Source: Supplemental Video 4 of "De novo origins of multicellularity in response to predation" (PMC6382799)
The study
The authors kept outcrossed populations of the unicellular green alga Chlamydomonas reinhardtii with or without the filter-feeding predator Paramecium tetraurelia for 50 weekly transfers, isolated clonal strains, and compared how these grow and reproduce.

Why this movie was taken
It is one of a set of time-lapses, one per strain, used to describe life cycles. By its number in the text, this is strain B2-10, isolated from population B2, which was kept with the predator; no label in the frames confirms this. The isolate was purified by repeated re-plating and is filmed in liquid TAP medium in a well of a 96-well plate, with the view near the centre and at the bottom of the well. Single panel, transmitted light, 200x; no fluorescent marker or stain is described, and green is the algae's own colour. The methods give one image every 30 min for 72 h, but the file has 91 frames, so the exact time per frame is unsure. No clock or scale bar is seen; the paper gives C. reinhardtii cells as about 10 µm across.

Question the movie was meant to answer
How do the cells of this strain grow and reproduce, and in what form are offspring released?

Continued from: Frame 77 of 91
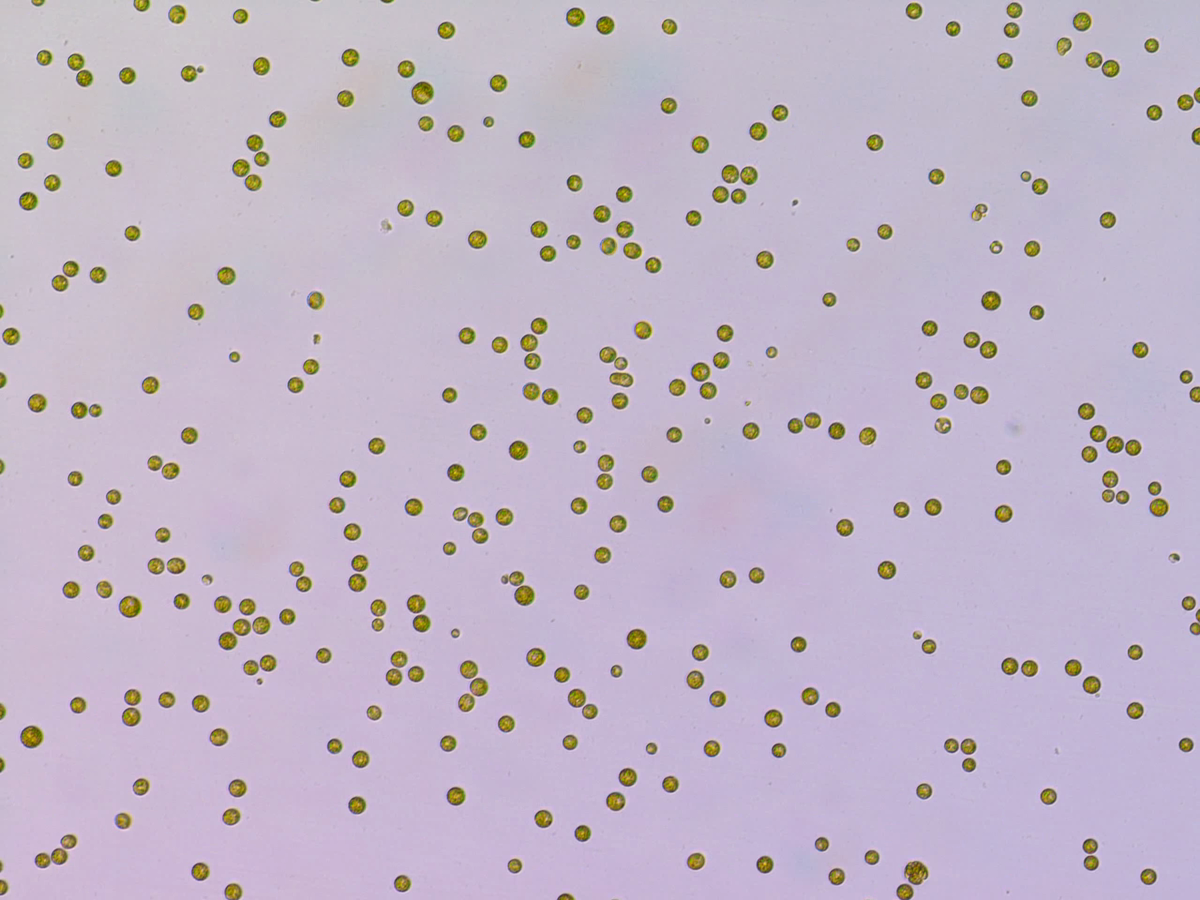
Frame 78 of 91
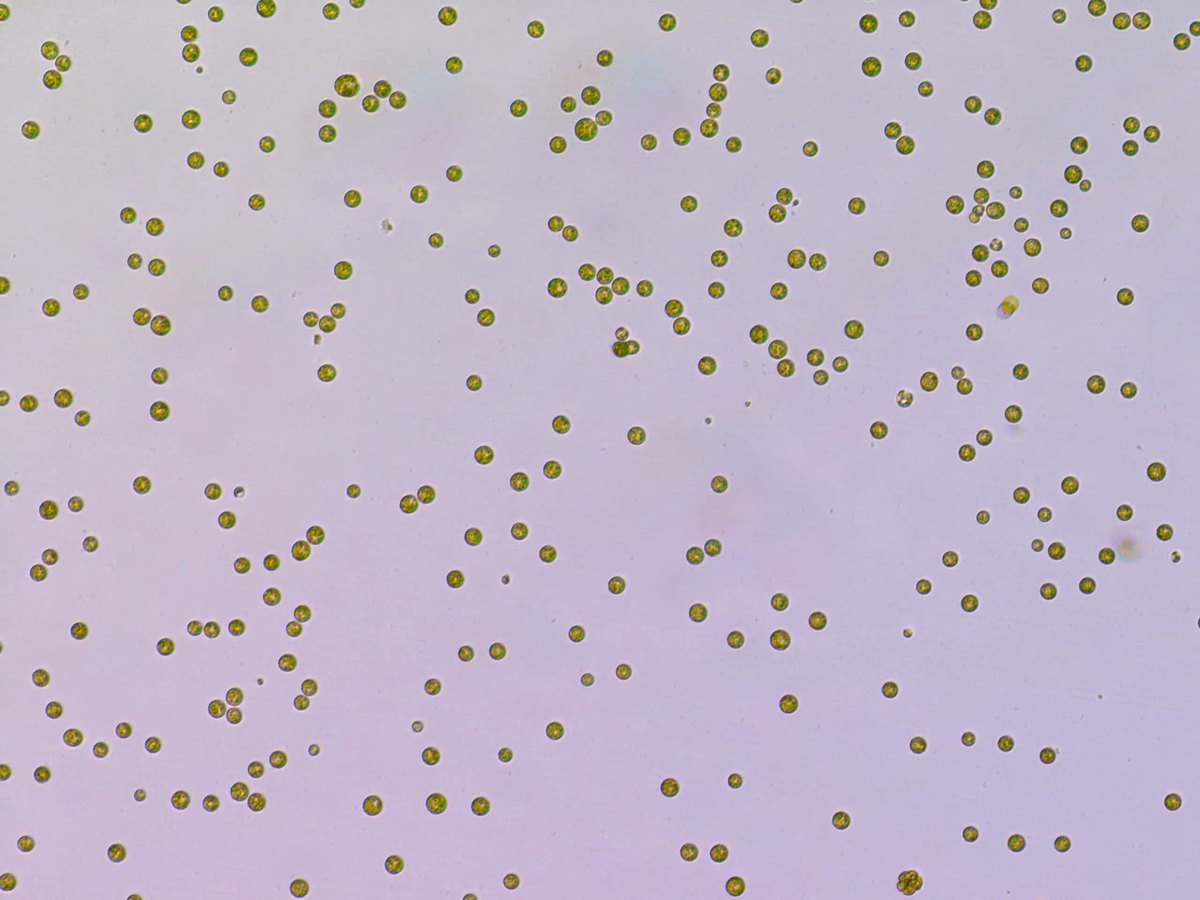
The leading mother of the third round moves from cleavage to a brood of nearly separate daughters. In the last view her contents were cut up inside an almost round outline. Now, almost at the same site by the edge, her daughters bulge as distinct rounded lobes, like the second-round rosettes shortly before they disappeared. Each daughter is probably rounding up and building its own wall while the mother wall still holds the group. I see no hatching yet, and the daughters can't be counted reliably.

The rest of the population remains mostly single and in G1. A few large cells look ready to divide but show no clear cleavage. Free cells have reshuffled while several remnants stay put, and total numbers change little. A blurred green cell out of the focal plane supports traffic between the well floor and the liquid above.

The two-lobed body is no longer identifiable at its site. A similar pale body now touches a darker cell nearby, but I can't tell whether it is the same one.

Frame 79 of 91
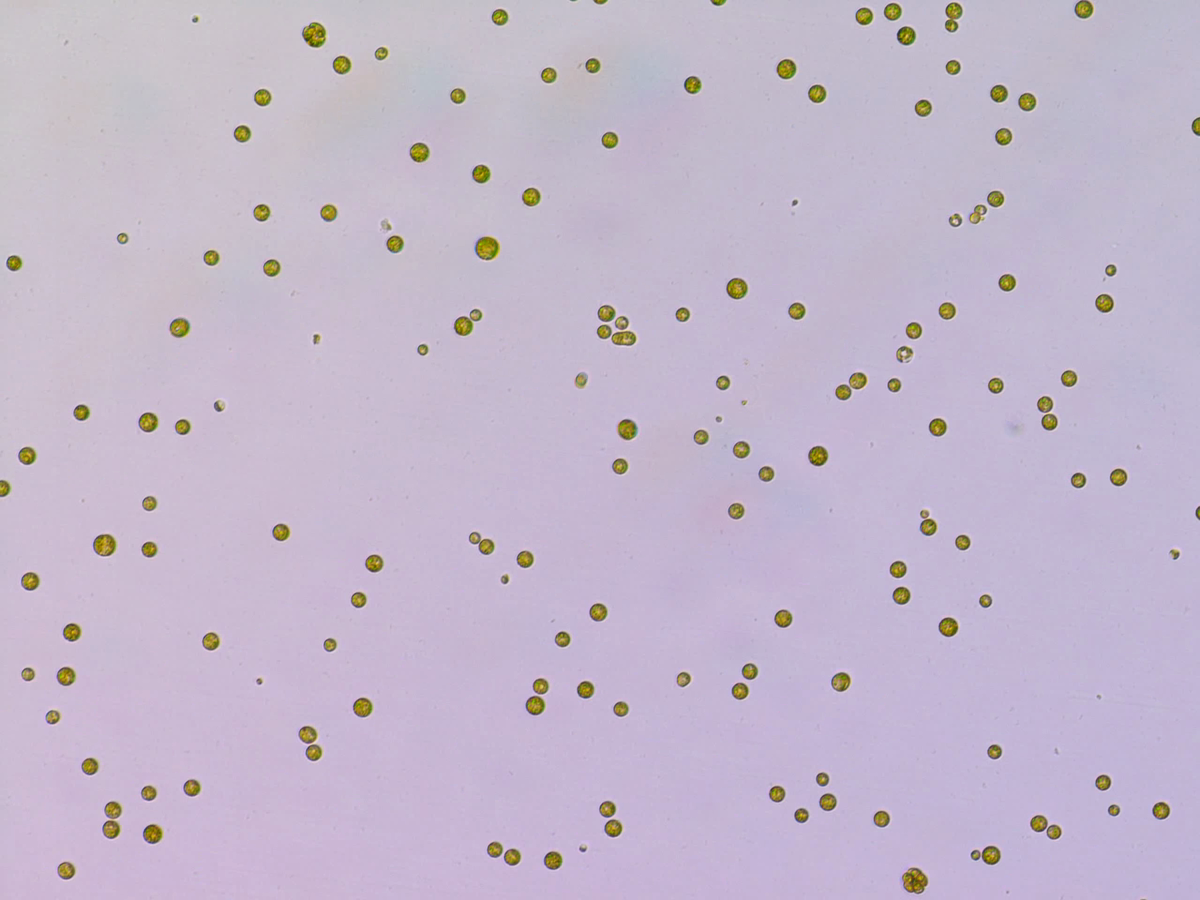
Free-living cells leave the well floor in large numbers while the dividing mothers stay. Counts fall from about 285 to roughly 150 in one interval with no matching rise in debris, so this is departure rather than death. Several small remnants keep their sites, which favours swimming over bulk flow. What prompted it isn't visible; a response to light or disturbance is only a guess, though in separate plate tests strain B2-10 swam strongly away from light (PMC5790280).

The leading brood remains almost in place at the edge, its daughters now more sharply rounded and separated by clefts. They are still held together, probably by the mother wall, and have not hatched. A second rosette is now present near the opposite edge. It could be the large cell seen close by in the last view, but the link is uncertain. A few other large cells remain uncleaved, so the third round is spreading asynchronously.

The two-lobed pale body is visible again where the pale and dark cells touched, so a passing cell probably hid it in the last view.

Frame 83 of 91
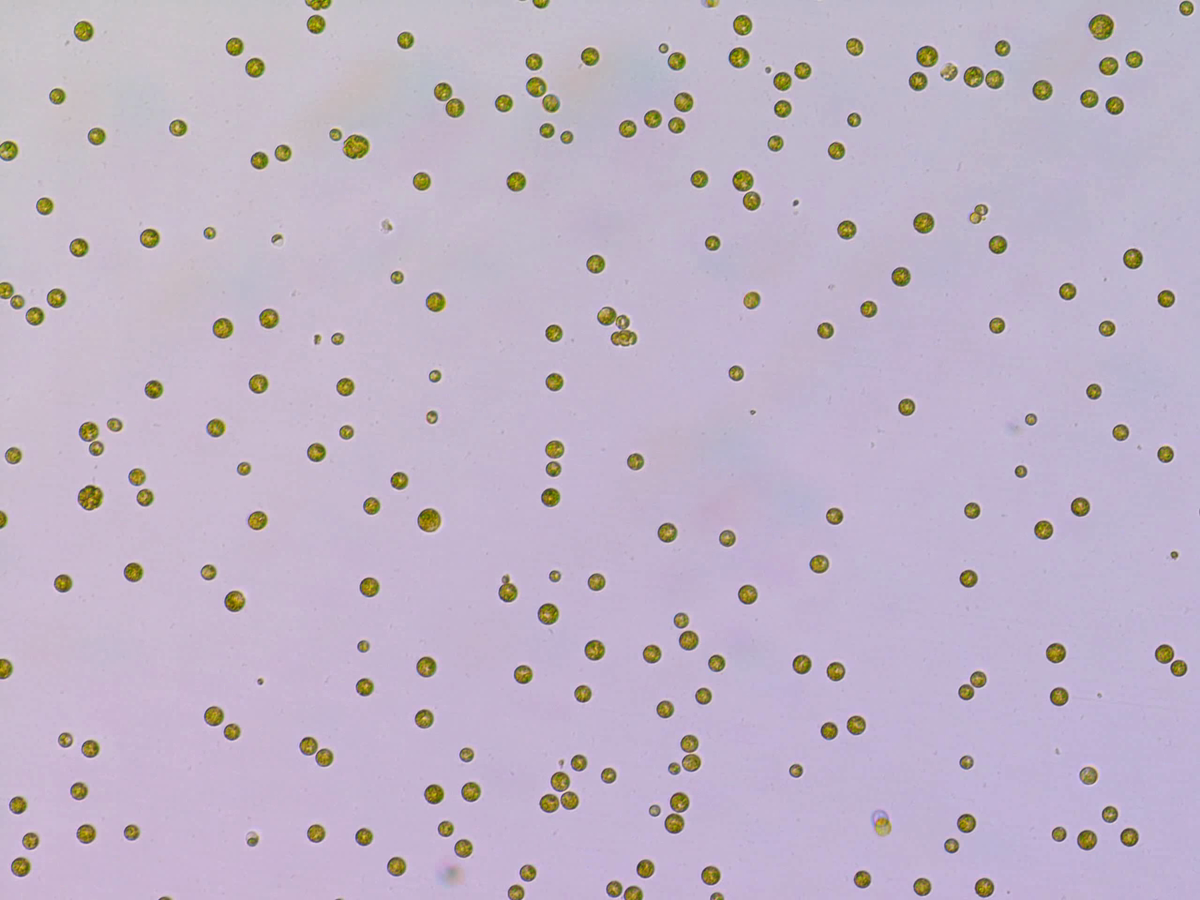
The two leading broods of the third round have broken up, and other mothers take their place. The rosette at the lower edge keeps its site for one more view and is gone in the next; the one near the opposite edge disappears one view later. I find no group of either size moving nearby, so single-cell hatching is again the likeliest outcome, though neither mother wall was seen opening and the daughters can't be picked out among passing cells.

A large cell that settled near the second site two views ago is now lobed, as is another near the side edge, probably the big mother seen close by earlier. The two-lobed pale body keeps its site and now shows at least three lobes in a row, so it is a small, irregularly dividing group, not two passing cells in contact. Elsewhere, a few large cells remain uncleaved, so mothers still divide as each becomes ready.

Cells in view fall further, to about 130, then recover to roughly 220. The newborn-sized class stays flat, so swimmers are probably coming back to the floor, which supports departure rather than death in the earlier drop.

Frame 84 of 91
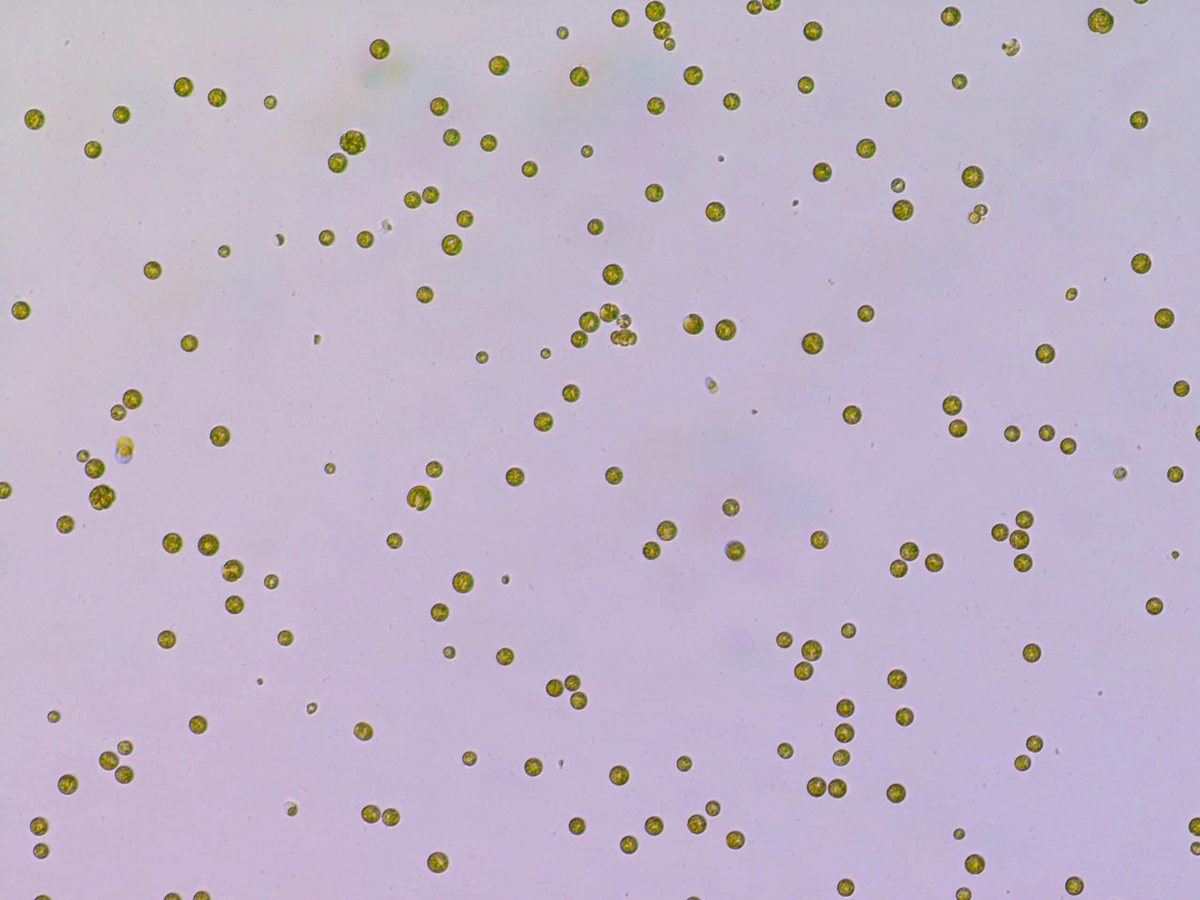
The third round recruits another mother while the two existing broods stay together. The large, uncleaved cell between the side-edge rosette and the middle of the field, almost in place, now has a notch in its outline, probably an early cleavage furrow. Another large cell near the upper corner also looks newly indented, but an overlapping neighbour could give that shape. The two lobed mothers keep nearly the same sites and have not hatched, so early cleavage and held broods coexist, as expected when each mother commits on her own schedule.

Free single cells reshuffle again, and their number falls to roughly 180, while several remnants, including the pale pair, stay fixed. With no matching rise in debris, swimmers have probably left the floor again. The pale-sided yellow body is gone from its site, and a similar one appears near the side-edge rosette. These could be damaged cells, or swimmers whose colours separated through movement during exposure.

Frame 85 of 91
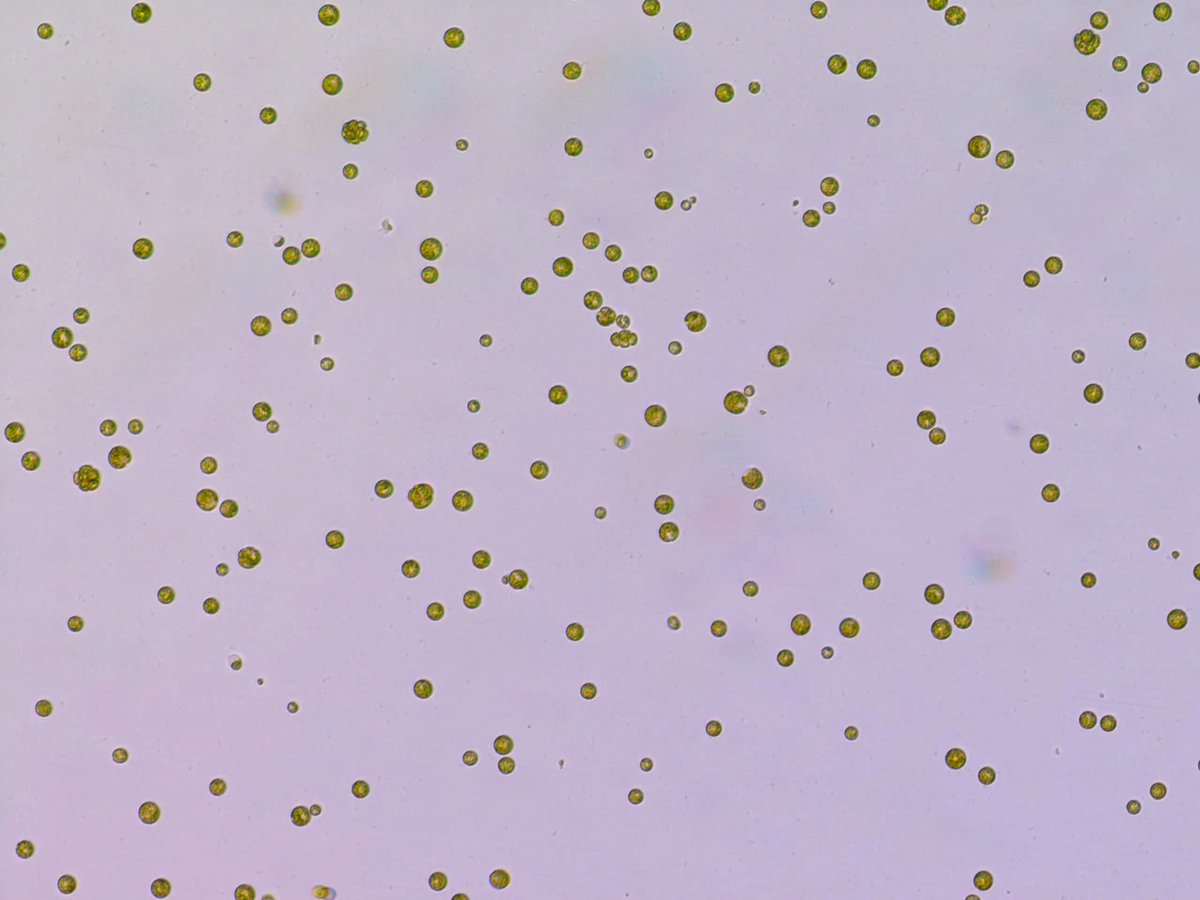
Cleavage in the third round moves forward in at least four mothers at once, and all of them keep their broods. The two established mothers, at almost the same sites, now bulge as rosettes of distinct rounded daughters, as earlier broods did shortly before they disappeared. The notched mother near the side-edge rosette has gained internal partitions at the same site, so that notch was probably an early furrow. The indented cell near the upper corner is now clearly lobed close to where it was, which makes real cleavage likelier than an overlapping neighbour. Daughters are probably still held by the mother wall, and I see no hatching.

Free cells reshuffle around these mothers and remain mostly single, at roughly 175, so the fall in numbers has paused. Two blurred bodies with separated colours are probably swimmers above the floor. The yellow, pale-sided body is gone from its site while the pale pair stays, which favours a moving cell over fixed debris.

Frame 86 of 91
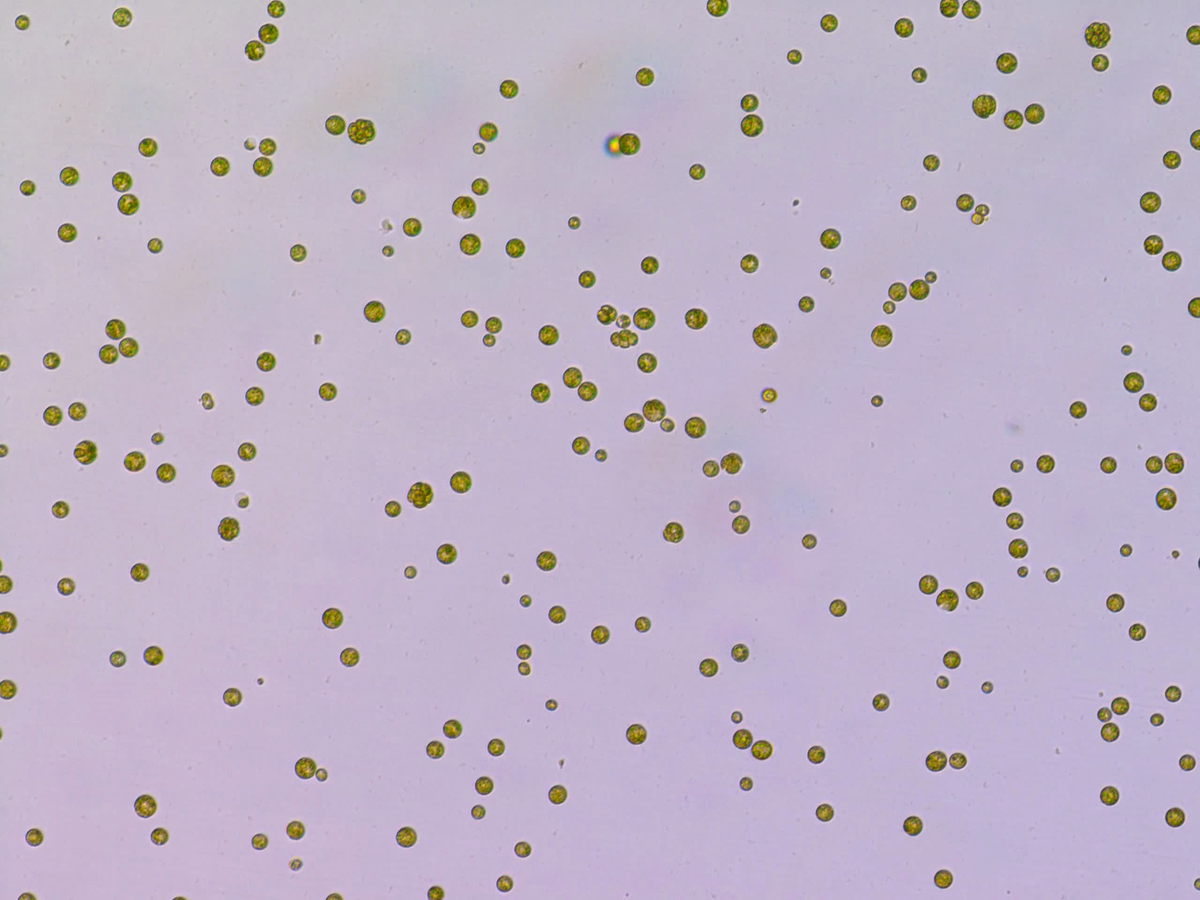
Broods in the third round mature at different sites, and one of the two oldest has probably just hatched. The side-edge rosette of bulging daughters is gone from its place. A compact, partitioned cell now lies about one mother's width away, but its outline is smoother, so it is probably another mother moving in. The same brood, shifted and turned, remains possible. No wall opening or burst of small daughters is seen.

The other old rosette stays together almost in place. The recently notched mother is now a rosette at its own site, and the upper-corner mother bulges into clearly separate lobes near its earlier position, so in both, cleavage reached nearly separate daughters within a few views of the first indentation. Large cells elsewhere have new notches or internal lobing, probably early furrows, so recruitment continues.

Free single cells reshuffle and rise to roughly 215. Nearly all the increase is in cells larger than newborns, so it is probably swimmers returning, not births. The pale pair stays fixed.

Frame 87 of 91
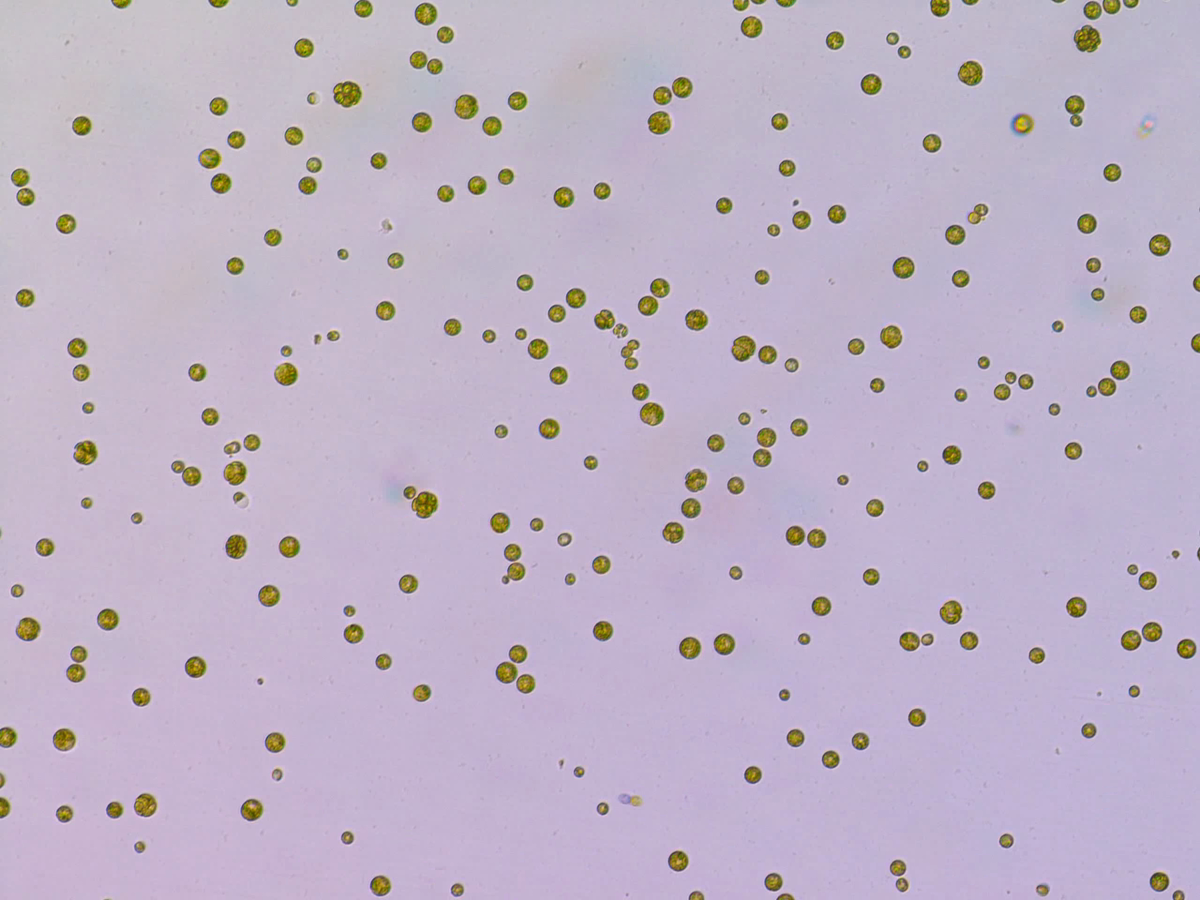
Third-round division keeps spreading, and newborn-sized cells now start to accumulate. The notched mother on the side away from the old side-edge rosette has a curved internal partition, almost at the same site, so its notch was probably an early furrow. A large cell near the upper corner has also become visibly lobed, and another beyond the middle of the field has gained a bulge at its margin. The upper-corner and mid-field rosettes remain compact. The oldest rosette's probable successor lies just over a mother's width away, still intact, so a held brood can shift without releasing daughters.

Near the centre, the irregular lobed body that had kept its site while gaining lobes has given way to three little separate cells there. This is probably its daughters coming apart, the closest view so far of release as single cells, though no wall opening is seen and passing cells could add to the group.

Free single cells reshuffle at roughly 230. Newborn-sized cells rise from about 40 to 70 while larger ones fall slightly, so births, here or nearby, now show in the population. The pale pair stays fixed.

